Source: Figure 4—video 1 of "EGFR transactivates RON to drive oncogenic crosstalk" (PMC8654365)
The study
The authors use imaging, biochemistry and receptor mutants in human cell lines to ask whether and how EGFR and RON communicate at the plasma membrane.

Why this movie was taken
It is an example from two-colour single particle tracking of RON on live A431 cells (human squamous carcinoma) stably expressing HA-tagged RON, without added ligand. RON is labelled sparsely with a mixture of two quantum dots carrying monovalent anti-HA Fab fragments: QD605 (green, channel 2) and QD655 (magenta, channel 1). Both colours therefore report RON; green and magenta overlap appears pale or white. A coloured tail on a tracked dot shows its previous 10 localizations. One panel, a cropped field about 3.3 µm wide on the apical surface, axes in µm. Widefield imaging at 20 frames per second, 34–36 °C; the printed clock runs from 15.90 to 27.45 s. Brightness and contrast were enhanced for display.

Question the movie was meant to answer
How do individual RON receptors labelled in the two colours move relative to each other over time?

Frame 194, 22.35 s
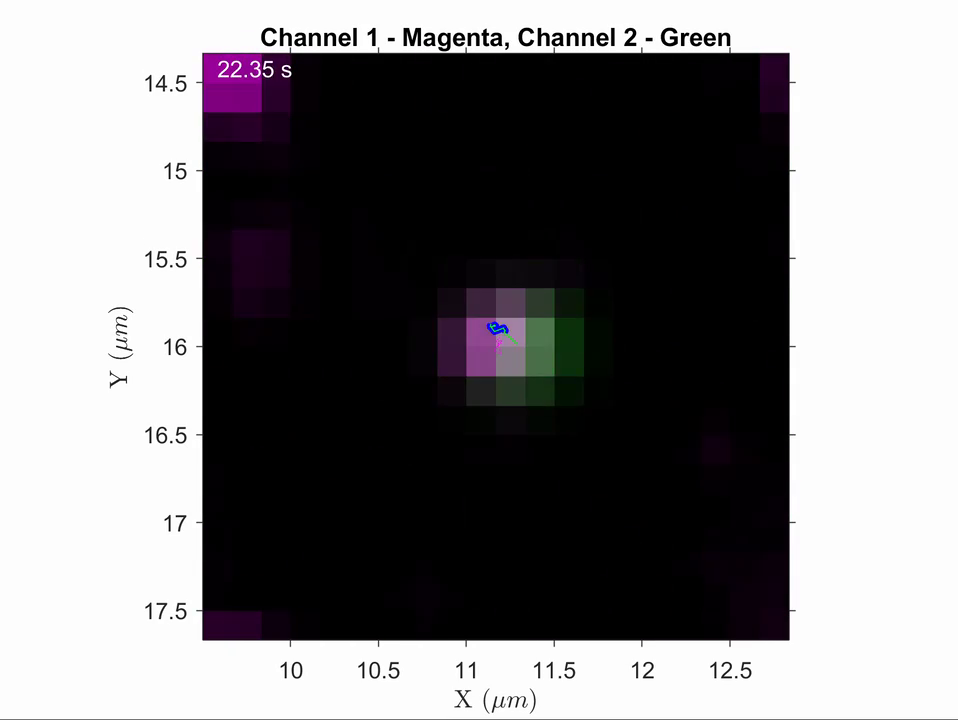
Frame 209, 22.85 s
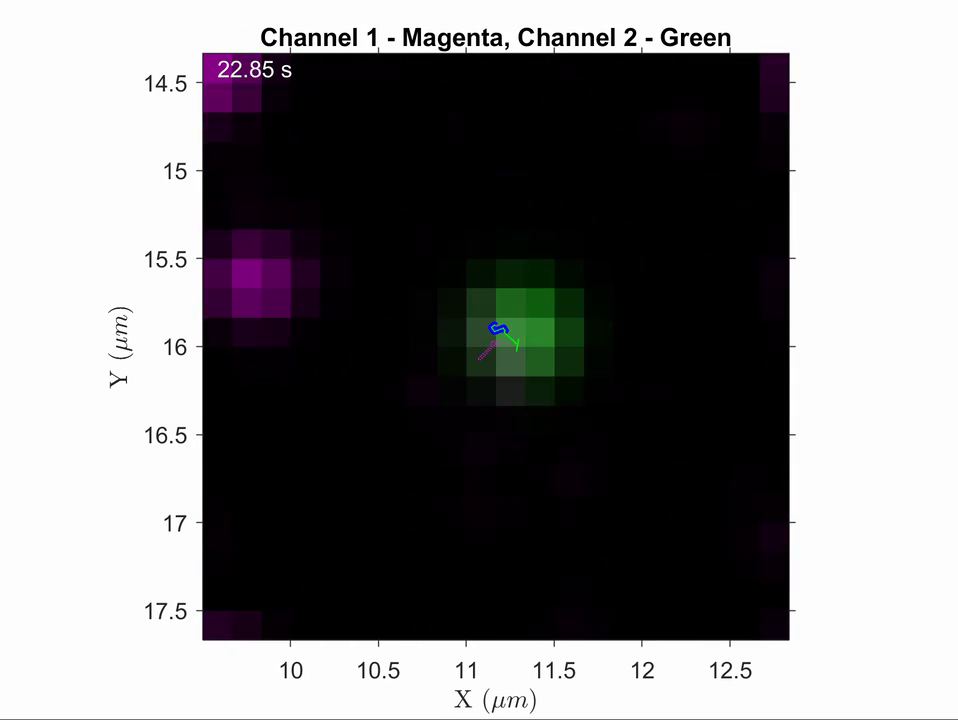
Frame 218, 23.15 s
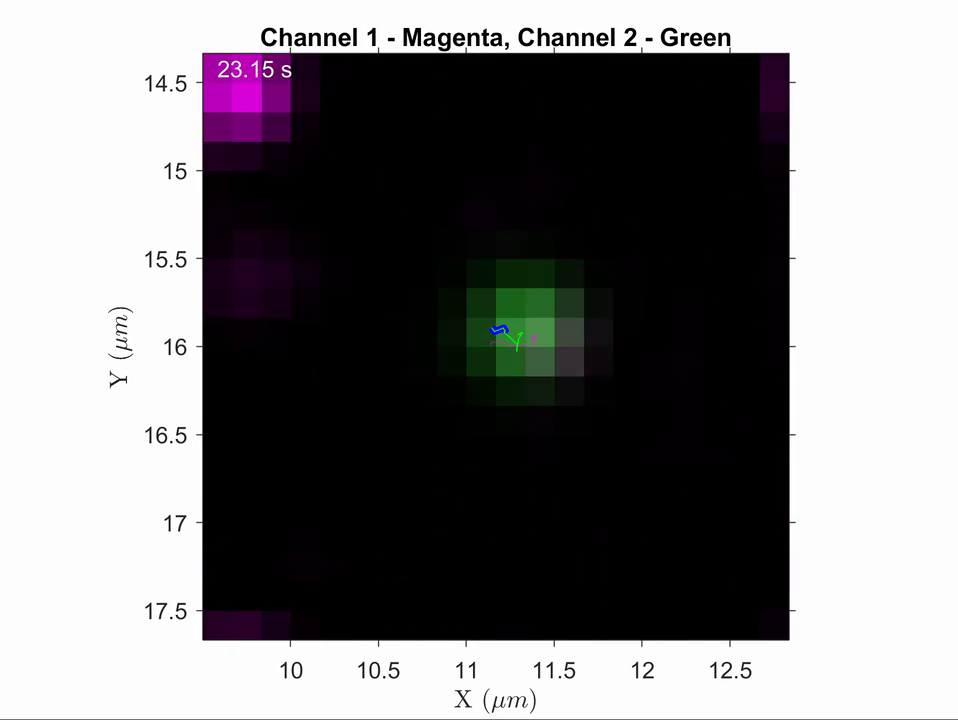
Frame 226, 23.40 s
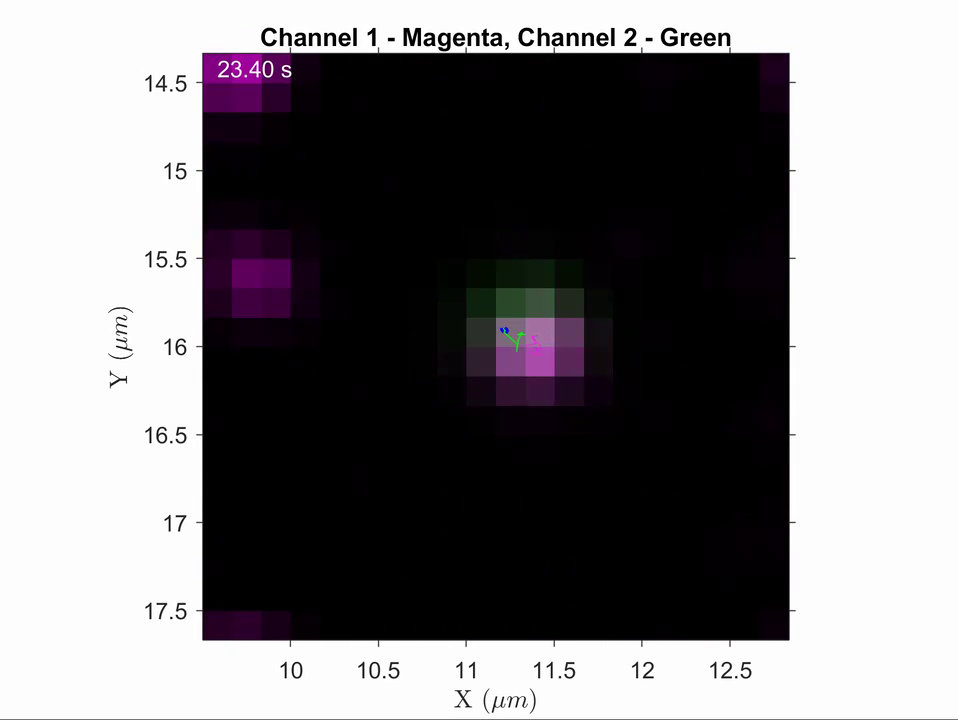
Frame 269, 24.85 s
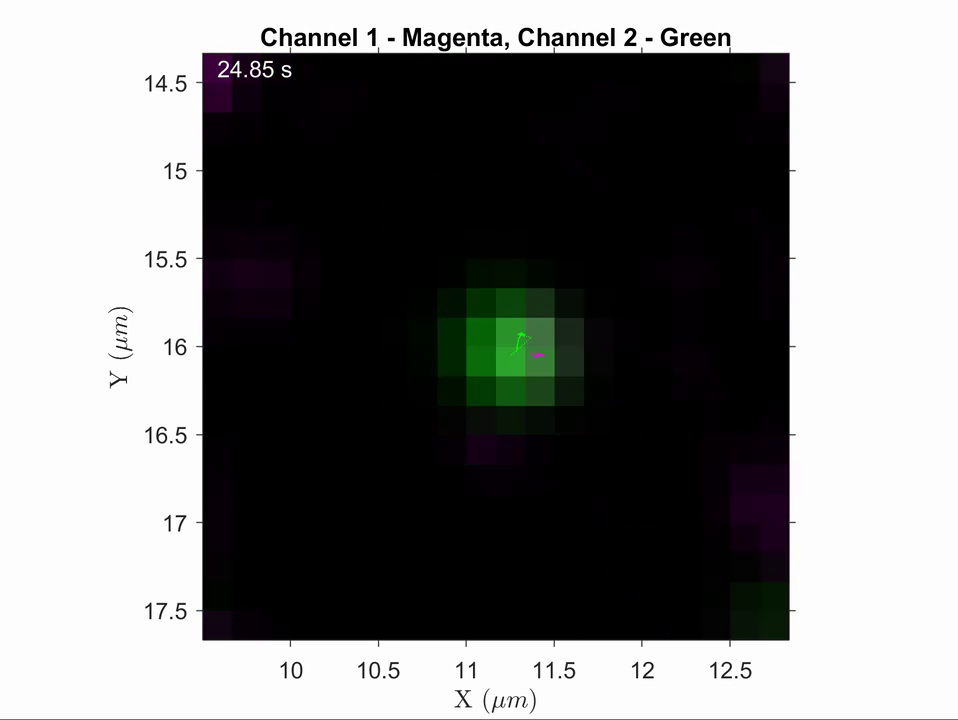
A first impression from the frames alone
Both RON receptors abandon the site they shared and end in two separate tight traps on opposite sides of it. Seen: for about 6 s the receptors share one site about 0.05 µm apart. By 23.25 s QD655-RON has a new site roughly 0.2-0.3 µm away. It returns there after every dark spell until about 27.05 s. QD605-RON settles from about 26 s on the other side of the original site, about 0.3 µm from its partner, and each wanders by no more than about 0.1 µm. Inference: this differs from one receptor escaping a fixed trap, and from two receptors roaming one corral. A corral wide enough for both should let each sample the other's side, yet in the last second they do not mix. Possible causes are separate actin corrals, separate parts of a large cluster, or capture of each freed receptor by an unlabelled RON or EGFR. If dissociated receptors are immobilised again at once, slow diffusion in resting cells reports capture as well as RON-RON pairing.

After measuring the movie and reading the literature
One parted receptor sticks, its partner hops nearby
In this single event two paired RON receptors come apart; one stays at a single new spot about 0.2 µm away for four seconds, while the other steps through several resting places within about 0.3 µm, so only one of the two is held in a lasting trap of its own.

Two RON receptors, each with a different quantum dot, sit together for about six seconds and then part. The first reader saw both end in separate tight traps on opposite sides of the old site. Everything below is one event; the cause was not tested, since the movie has no actin, clathrin or EGFR marker.

The parted end state is real: 0.24-0.38 µm apart in 25 of 25 frames from 25.8 to 27.05 s, against 0.04-0.05 µm before. One trap is supported. QD655-RON stays at one place for 4.1 s, reappearing there after dark spells, and its spread is too narrow for free motion in a shared patch (3.8% of simulations at D 0.001 µm²/s, none at 0.003 or above).

The second trap is not. QD605-RON makes four dwells of 0.55-1.7 s and is moving again at the end. Its steps are abrupt compared with simple diffusion (0 of 3,000 simulations as large). Nor is the ground exclusive: for two frames QD655-RON was where QD605-RON later rested, before crossing 0.33 µm in 0.35 s. 'Opposite sides' depends on a drift correction from one noisy spot, which also brings QD605-RON to within 0.12-0.13 µm of its start.

I first read this as one slow patch. The stricter test went against a featureless patch: the separation and both spreads together occurred in 0-0.4% of runs at the measured mobilities, and 16% at best with slower ones. I therefore favour a small area with several sticking points, at about 50%. Separate traps (25%) and a larger slow cluster (20%) remain open.

Other movies give mixed support. In the one other RON/RON movie that shows parting, receptors stay about 0.13 µm apart (0 of 153 frames above 0.3 µm) and change sides, unlike two traps; but before first contact they sat 0.4-0.8 µm apart at distinct places. In one of two parting EGFR/RON movies RON stalls about 0.5 µm away; in the other the green receptor roams and returns. Two movies show pairs that do not part.

The paper plots this event in Figure 4B but, in what I read, discusses pair lifetime rather than what follows. The nearest paper I opened shows EGFR switching between free, confined and immobile states; MET has similar classes, and co-confinement has been modelled for ErbB2/ErbB3. The closest by title could not be opened. What is left is a single new example, and a question that needs many partings to answer.

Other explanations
(a) Each freed receptor caught in its own separate trap (first reader): about 25%. For: QD655 is locally held and a featureless disc fails; late clouds are tight. Against: QD605 makes four dwells and ends moving; QD655 briefly visited QD605's later place. It differs from my reading mainly in whether QD605's last dwell is a trap.
(b) Both bound to a larger cluster or scaffold that rearranges slowly: about 20%. For: slow motion both before (D about 0.001) and after parting; EM clusters of RON in the paper. Against: 0.33 µm crossing in 0.35 s.
(c) Artefact of drift, a second dot or colour offset as the cause of the separation: about 5%. The offset is constant at about 0.04 µm. Two overlapping green dots are disfavoured: QD605 dims (median 168 to 96) as it steps left at 25.3-25.4 s but re-brightens without shifting. Drift may explain the shared y shift.
(d) Clathrin pits, as a cause within (a) or the main reading: untested. The paper's EM found EGFR, not RON, in pits after EGF.

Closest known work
Nearest opened: PMC4648588, EGFR alternates between free, confined and immobile states over seconds; same hop and stall, but EGFR, and I saw no account of pairs after they part in the passages read. PMC5586345 (opened): resting MET, a relative of RON, has free, confined and immobile classes (immobile D 0.0017 µm²/s); one colour, no pairs. PMC4981600 (opened): simulation of ErbB2/ErbB3 co-confinement; same idea, other receptors. PMC8654365 (source, opened): plots this event. PMC3210321 (ErbB1 domain co-confinement): likely closest by title, not in the open collection. PMC5057110 and PMC10170156: abstracts only (cages within actin corrals; EGFR in tetraspanin nanodomains). What is left as new: the same behaviour for both members of one RON pair after parting, n=1.

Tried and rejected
A plain shared patch without sticking points, my first wording: rejected by the joint simulation. Lack of mixing alone as proof of traps: rejected (stricter run 7-30% at D 0.001-0.003 and below). Composite green dot: not supported. Bleed-through: rejected, magenta falls to about 10 while green stays above 130. Saturation: none. Limits: drift rests on one spot with 0.04 µm scatter and no reference for 20.3-22.7 s; simulation inputs (D, disc radius) are taken from this same event and the tests were chosen after seeing it; the abrupt-step test used drift-corrected tracks and D 0.003 only. Other2 was read at every second file and its clock reconstructed; its per-second spreads (R95 0.08-0.31 µm for green after first contact) are looser than here. The 0.032 value is a mean over cells, not a per-track distribution. Movies 3 and 6 were viewed, not tracked.

